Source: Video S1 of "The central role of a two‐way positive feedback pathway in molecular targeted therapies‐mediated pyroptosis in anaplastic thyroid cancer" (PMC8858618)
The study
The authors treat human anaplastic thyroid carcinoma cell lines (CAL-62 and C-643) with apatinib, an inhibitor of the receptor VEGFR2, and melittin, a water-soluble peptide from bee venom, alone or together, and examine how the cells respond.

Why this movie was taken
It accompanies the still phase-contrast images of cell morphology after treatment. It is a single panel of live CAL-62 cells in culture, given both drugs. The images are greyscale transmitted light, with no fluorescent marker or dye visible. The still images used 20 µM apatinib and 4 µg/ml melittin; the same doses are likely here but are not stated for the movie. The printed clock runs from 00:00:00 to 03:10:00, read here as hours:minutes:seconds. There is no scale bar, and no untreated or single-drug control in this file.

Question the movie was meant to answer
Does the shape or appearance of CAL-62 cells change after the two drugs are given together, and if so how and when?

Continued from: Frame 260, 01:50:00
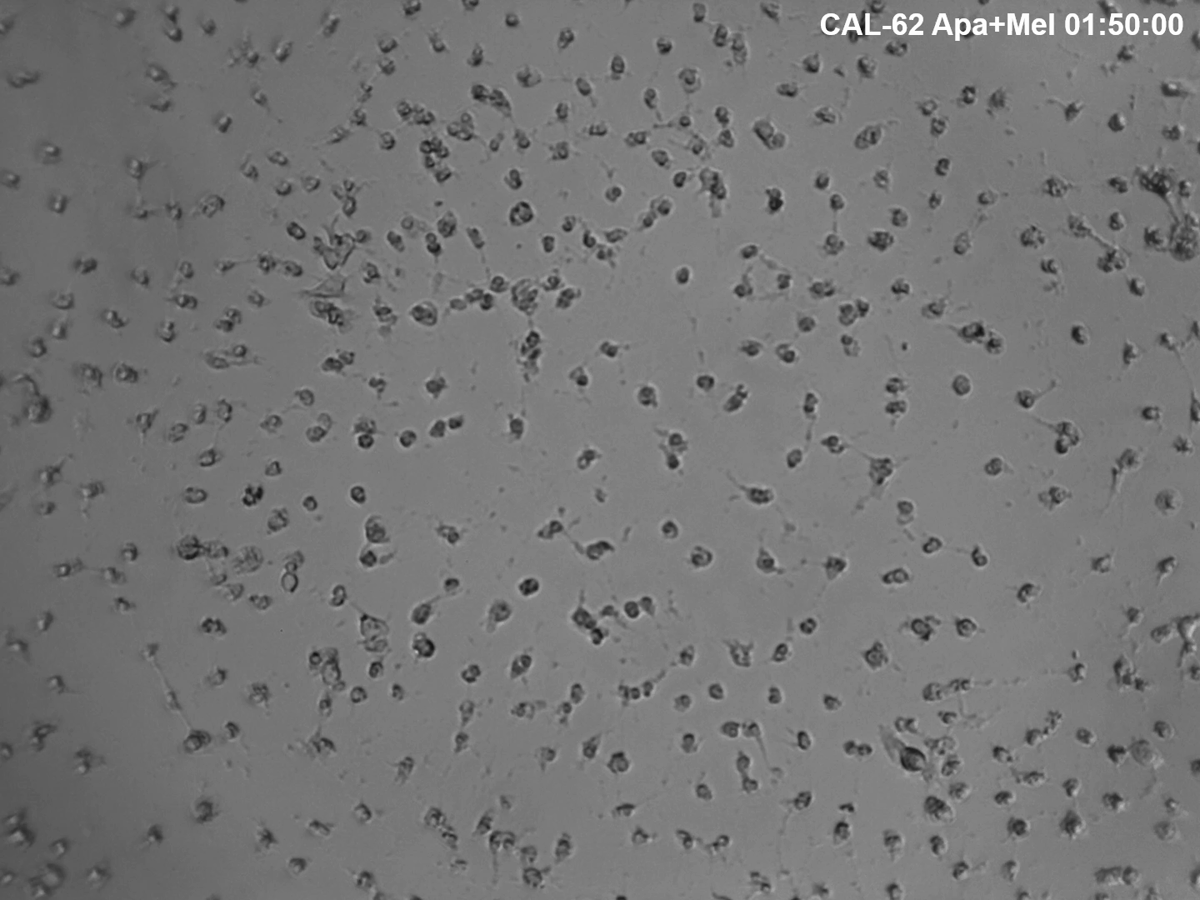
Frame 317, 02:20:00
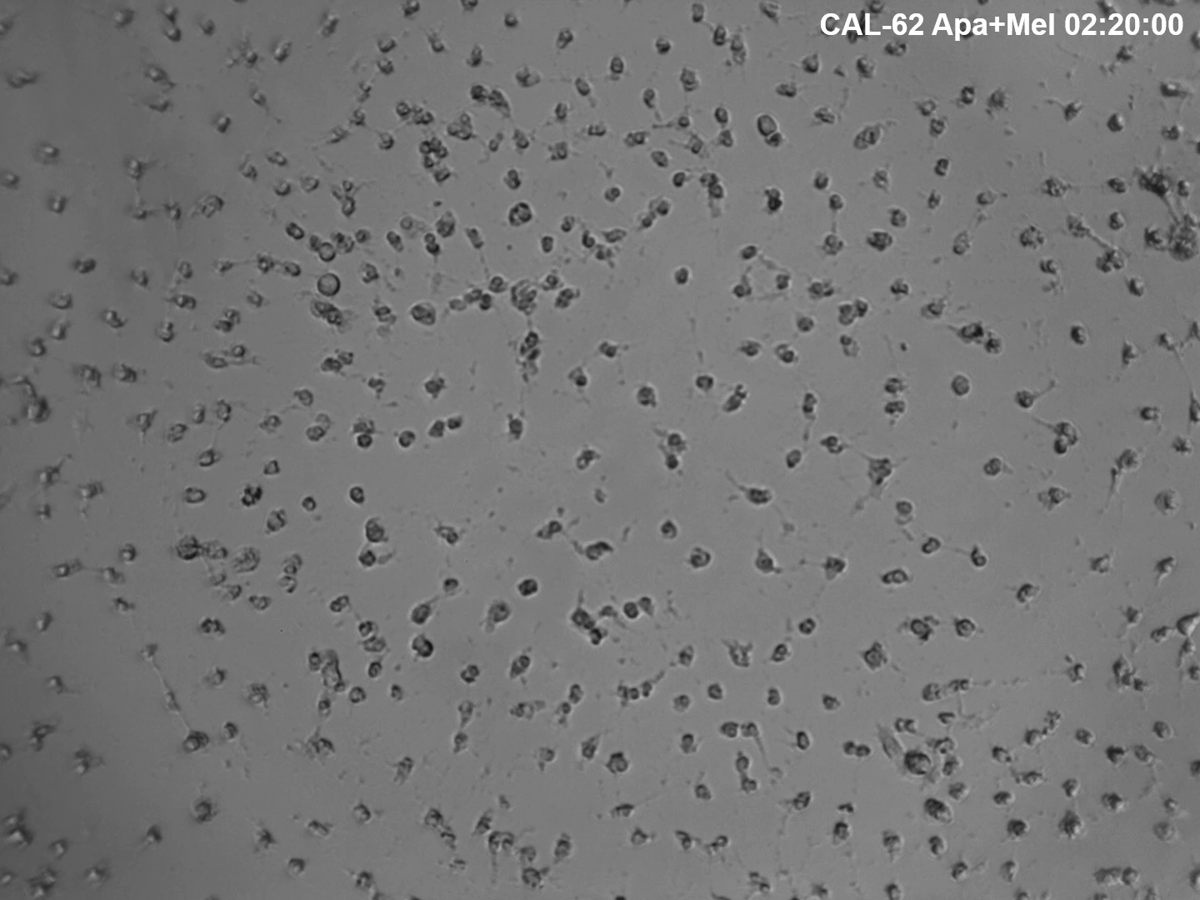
Only a handful of CAL-62 cells still have enough volume and membrane integrity to respond, and they are following the same path as the rest. In one crowded group, a thin, flat cell rounds into a smooth, clear-edged sphere by 130 minutes and remains so at 140, while its angular neighbour follows a step later, becoming a smaller sphere by 140. Rounding alone would narrow these outlines, so any gain in volume is inferred. In a second group, an angular cell rounds into a disc by 120 minutes and is a compact remnant by 130. A nearby pale disc holds its outline until 130, then collapses, so the swollen stage varies in length, perhaps with how fast each membrane leaks and finally fails.

The dense body near the lower cluster is rounder and, by 140, more granular beside its flat, elongated neighbour, but has not clearly collapsed. Elsewhere, remnants and threads barely change and no cell re-spreads. This supports irreversible injury, though viability remains untested.

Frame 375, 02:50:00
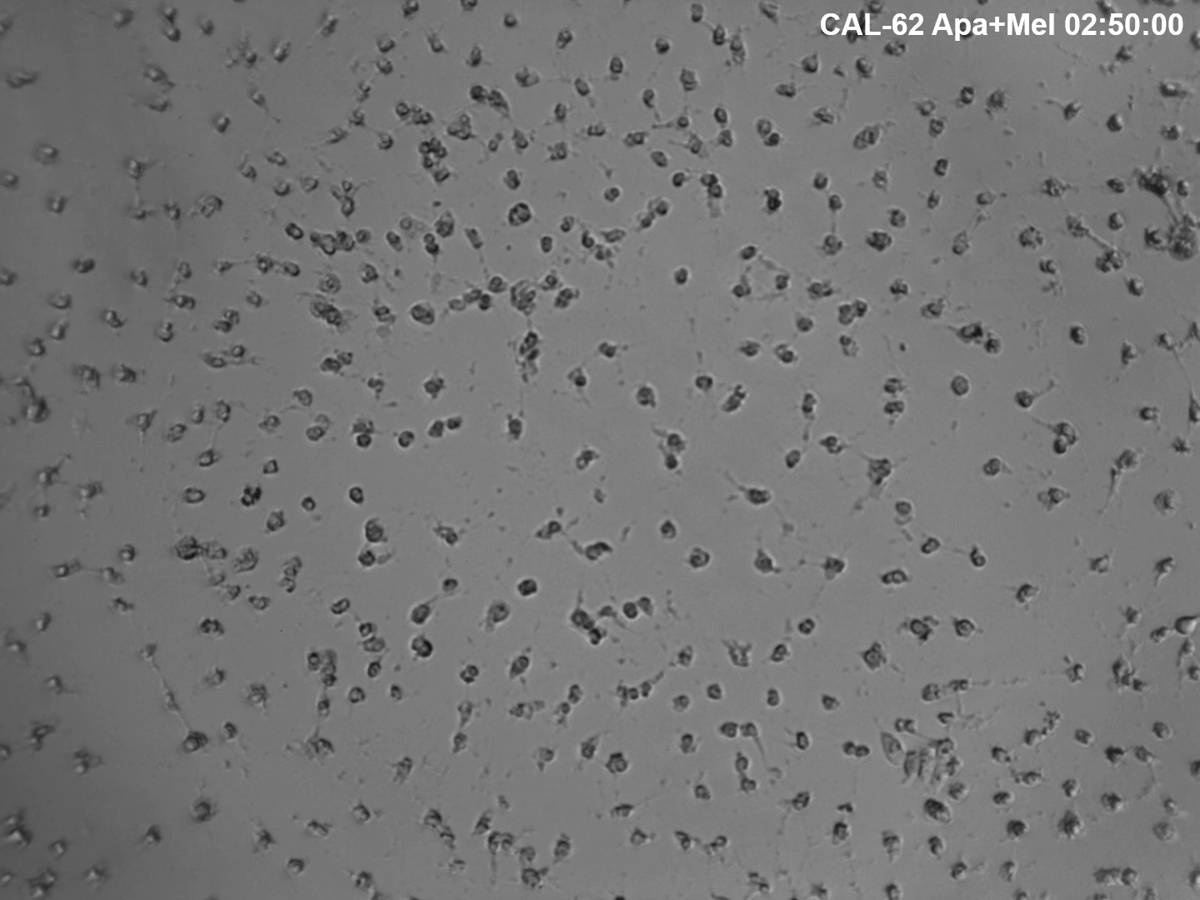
The last rounded CAL-62 cells are deflating, so the holdouts from the previous interval gained only time. In the crowded group, the large smooth sphere and the smaller one beside it have become compact granular remnants by 150 minutes. In the second group, an elongated cell opens into a pale, thin-edged disc by 150 and is compact by 160. A clear-edged oval cell near the top of the culture has also shrunk to a small body. Once swollen, these cells probably could not pump out ions fast enough or reseal their membranes.

Near the lower cluster, the dense, rounded body has lost its refractile edge by 150 minutes, leaving several narrow, granular bodies. These may be its collapsed parts or neighbouring cells it had overlapped. Rupture seems likely, but detachment of the rounded body would look similar. The flat, elongated shape beside it outlasts this change as a smooth spindle with a clear outline, so it is probably a separate cell that is still intact.

Nearly all other remnants keep their shapes and threads. With so few intact cells left, this quiet reflects exhaustion of the responding population rather than recovery, and it does not show what apatinib adds.

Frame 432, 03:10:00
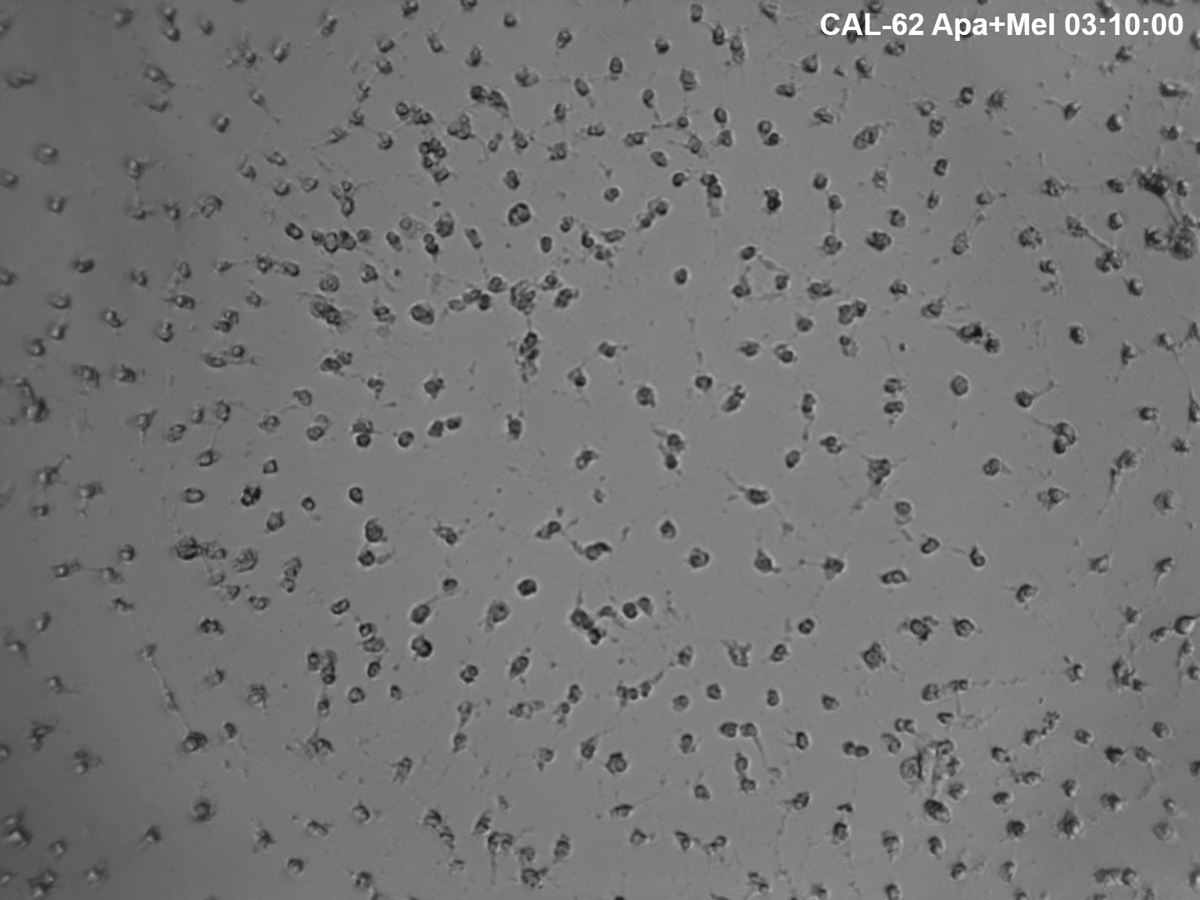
The response has almost run out, but a few remaining cells near the lower cluster are still taking the same path. The smooth spindle rounds into a clear-edged disc with its granular contents to one side by 180 minutes, and is a small, compact remnant by 190. Beside it, one of the narrow, dark-edged bodies rounds in turn into a pale, clear-edged disc at 190, so at least one cell is still in the swollen stage when the movie ends. A body that can still balloon must have kept an enclosing membrane until then, so these were late-responding cells rather than collapsed fragments. It need not have been sealed: in pyroptotic macrophages, swelling follows the entry of a normally excluded dye (PMC5682879).

Elsewhere, the remnants and their threads hold still, without re-spreading, new protrusions or progressive fragmentation. Over three hours, the order of rounding, swelling and collapse best fits lytic injury, probably by melittin permeabilising the membrane. Confirming it would need a dye-uptake or LDH-release assay, and single-drug controls would be needed to show whether apatinib sensitises the cells.

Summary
CAL-62 cells keep their volume and shape through ion pumping, a sealed plasma membrane, actin tension and adhesion. Under apatinib plus melittin this control failed cell by cell. At 00:00 most cells were attached, spindle-shaped or stellate, with many jagged margins. By 00:10 many had become smooth and a few carried clear bulges; by 00:20 the first had collapsed. Through 01:00 spread cells rounded into clear-edged discs or balloons, then deflated into small granular bodies. Of 186 remnants that could be traced back, 30% had their final form by 00:30, 70% by 01:00 and 95% by 01:30. Crowded groups supplied most of the late balloons. A few holdouts followed until 03:10, when at least one cell was still a swollen disc. Collapsed cells did not visibly re-spread, and many kept their threads.

Swelling before collapse fits water entry through membrane pores and then rupture. Melittin or gasdermin pores could each do this. Speed does not decide between them, because the time since drug addition is unknown.

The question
Yes, the cells change shape profoundly after both drugs. Attached, spread cells become smooth and rounded, often with a clear balloon, then shrink to compact, granular remnants. Smoothing is visible by 00:10, the first collapses by 00:20, the halfway point falls near 00:50, and the last cells respond between 02:20 and 03:10. Comparing 00:00, 00:30, 01:00 and 03:10 shows the sequence.

The movie answers how and when clearly on its own clock, but attribution to the drugs only partly. It has no untreated or single-drug control, and 00:00 may not be the moment of addition. The paper's companion movie of C-643 cells under the same pair shows the same swelling and collapse, also half complete at about 00:50 to 01:00, so it is not peculiar to one line; it is not a control either. The shapes favour lytic death over classical apoptosis, but do not prove rupture, identify the pore or show synergy. Outlines mostly narrow with time, so swelling is read from clear discs and balloons, not measured volume.

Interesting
1. Some cells balloon on one side, with granular contents left behind (from 00:10, largest at 01:00 to 01:30). The membrane may detach from a weakened cortex there. I am confident of the bulge, less of its cause: melittin causes swelling and blebs in other cancer lines (PMC6797111), and GSDME-dependent pyroptosis makes similar balloons in other anaplastic thyroid lines (PMC11322489). Imaging membrane and actin reporters with a dye that enters only leaky cells would test this. Knocking out GSDMD or GSDME, and checking their cleavage, would separate gasdermin from direct melittin pores.

2. Cells collapse up to three hours apart. The most crowded fifth of the cell-covered area settled at a median of 80 minutes, against 40 in the sparsest fifth, and 31% of it settled after 01:30, against 2%. Shielding from peptide, membrane repair or cell state could delay these cells, although overlapping neighbours also make a crowded spot look late. Tracking single labelled cells against local density, with labelled melittin and calcium imaging, would test it.

3. Threads between cells and to the substrate outlast cell volume, still visible at 03:10. Adhesions and residual cytoskeleton may survive lysis. Persistence is clear, their composition unknown. Staining for actin, tubulin and paxillin, plus gentle washing, would show what holds the remnants.

